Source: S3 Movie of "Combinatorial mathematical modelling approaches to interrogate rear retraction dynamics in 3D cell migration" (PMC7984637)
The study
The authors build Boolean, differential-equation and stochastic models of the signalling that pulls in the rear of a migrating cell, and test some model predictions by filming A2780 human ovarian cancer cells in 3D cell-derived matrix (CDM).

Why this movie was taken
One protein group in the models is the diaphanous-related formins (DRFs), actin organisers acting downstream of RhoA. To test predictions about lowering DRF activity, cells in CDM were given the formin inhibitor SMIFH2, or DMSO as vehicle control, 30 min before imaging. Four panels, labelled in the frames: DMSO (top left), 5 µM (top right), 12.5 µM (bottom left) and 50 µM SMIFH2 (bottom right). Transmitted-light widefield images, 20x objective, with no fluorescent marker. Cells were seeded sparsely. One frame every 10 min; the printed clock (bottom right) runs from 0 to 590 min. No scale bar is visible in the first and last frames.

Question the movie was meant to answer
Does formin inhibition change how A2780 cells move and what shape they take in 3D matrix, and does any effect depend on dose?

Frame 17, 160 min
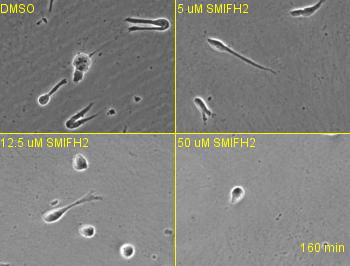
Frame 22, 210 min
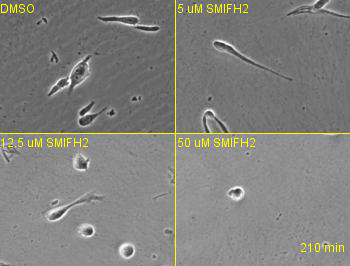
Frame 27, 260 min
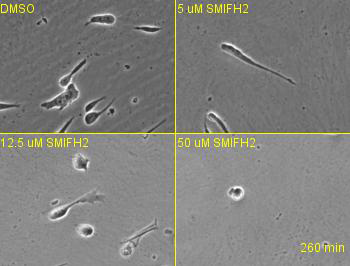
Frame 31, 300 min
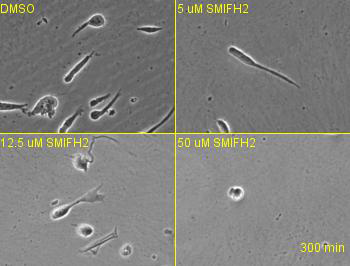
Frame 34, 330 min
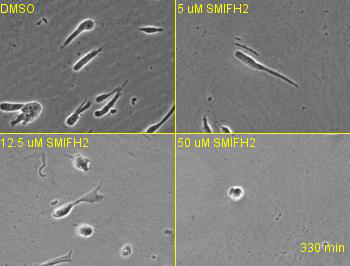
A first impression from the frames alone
Two U-shaped, two-pronged bodies each separate into unequal motile pieces, and one small piece then stops travelling. Seen: both bodies have two parallel prongs joined by a thick rear, and both resolve into two separate, unequal bodies at about 160-230 min. After the upper-right pair splits, the larger piece rounds, turns and migrates. The small slender piece hardly moves from about 280 min to the end. Established: cells pulled by competing fronts can tear (traction-mediated fission) and shed anucleate cytoplasts. Inference: a fork that is not resolved may end in fission rather than prong withdrawal. The alternative is closely paired cells, perhaps recent daughters, coming apart. If fission is right, splitting is a third outcome of fork resolution that the rear-retraction framework does not include.

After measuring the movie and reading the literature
Two forked bodies each come apart unequally
In the untreated panel, 2 of 2 fork-shaped bodies examined came apart into a large and a small piece, and 1 of the 2 small pieces then stayed almost still for hours; whether a single cell broke or two closely paired cells separated cannot be decided without a nuclear or membrane label.

What decides this finding is missing: the movie has no nuclear or membrane label, so nuclei cannot be counted, and the best optical substitute did not discriminate. I gave that substitute a harder control, and it counted against my earlier reading.

What is seen is solid. In the vehicle panel 2 of 2 forked bodies each become a large and a small body. The upper one is a U with two forward prongs and a single rounded rear; between 160 and 170 min the lower prong's tip pulls back while the other advances, and the two come apart. The lower one separates about 10 min later. The small pieces have roughly half to two-thirds of the large pieces' dark area. One of the two small pieces stops: the upper moves about 5 px in 300 min, near the panel drift of about 3 px. The other travels about 24 px in 160 min.

Was each fork one cell? The prongs join through dark pixels before the split and not after. But bodies known to be separate also read dark when touching: 3 of 32 readings were as dark as the forks (-14 to -18), and 5 of 32 were -10 or lower. Single cells were darker, -20 to -32 in 8 of 8 readings. So the measure times the split and cannot prove fission.

I still lean to one cell losing a prong for the upper body (about 55%), from its smooth single rear, the paired advance and withdrawal, unequal sizes and a dark spot that stays with the large piece. For the lower body paired cells are at least as likely: its rear holds bright gaps and its small piece migrates on. One spindle in 5 uM SMIFH2 forks in view and parts, but one piece crosses the frame edge. Traction as the cause is untested.

Splitting is not the rule: 2 of 2 forks followed in S2 resolved without it, and no clear case appeared in three S4 windows. Two divisions in S2 rounded up brightly first, unlike these.

The retrieved passages of the paper do not report it; Fig 6F includes stills with the products, unmarked. The nearest known result is fragmentation of leukocytes with competing fronts after microtubule or Lfc loss. Endothelial fragments that crawl and then halt are also known. What would be new is only the setting, vehicle-treated carcinoma cells in cell-derived matrix, in at most two events. A nuclear and membrane label would settle it.

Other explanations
1. Two cells in tight contact that separate: about 40% upper, 55% lower, including daughters and binucleate splitting below. For: both enter two-pronged from off-field; contacts between cells are common; known-separate bodies in contact can read -14 to -18, like these; the lower small piece migrates on. Against: the smooth single rear of the upper U, unequal sizes; most readings from neighbouring separate bodies (27 of 32) are brighter than -10.
2. Recent daughters (about 5-10%, part of 1). In S2, 2 of 2 divisions seen show bright rounding then two similar bodies. Not seen here, but a division off-field is possible.
3. Binucleate cell splitting (about 5-10%, part of 1): both pieces nucleated; cannot be tested.
4. Ordinary rear shedding (under 5% for the upper body). It does happen once in this panel: a trailing fragment detaches at frames 40-44 and shrivels by frame 60. The upper lost piece was a forward prong.
5. Artefact of focus, drift or repeated frames: excluded.

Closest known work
Nearest: PMC7265309 (opened). Dendritic cells with competing protrusions rupture into motile pieces after nocodazole, and Lfc-/- cells auto-fragment into migratory cytoplasts in more than 25% of cells. Same: competing fronts, fragmentation. Differs: amoeboid leukocytes, perturbed, channels or collagen. Left as new, if fission is right: 2 possible events in vehicle-treated carcinoma cells in cell-derived matrix.
PMC4063953 (opened): infected endothelial cells break at the rear; the fragment migrates for a few hours, then halts. Differs: trailing rear, effector-induced.
PMC6702736 (opened): traction-driven cytofission of daughters joined by a bridge.
PMC6863396 (opened): the related rear-retraction paper; no match for fragment, fission, cytoplast or split.
PMC2669054 (opened): multinucleation after failed cytokinesis; not a match.
PMC2645504 and PMC10150694 (abstracts only): a cytofission model; neutrophil-like cells resolving split fronts.

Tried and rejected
Optical connection as proof of one cell: rejected after the added control, because known-separate touching bodies read as dark (3 of 32 at -14 to -18). The same measure on the 5 uM panel: fails with oblique shading. Area conservation across the split: thin prongs fall below threshold. A splitting rate per fork: too few forks; S4 too dense.

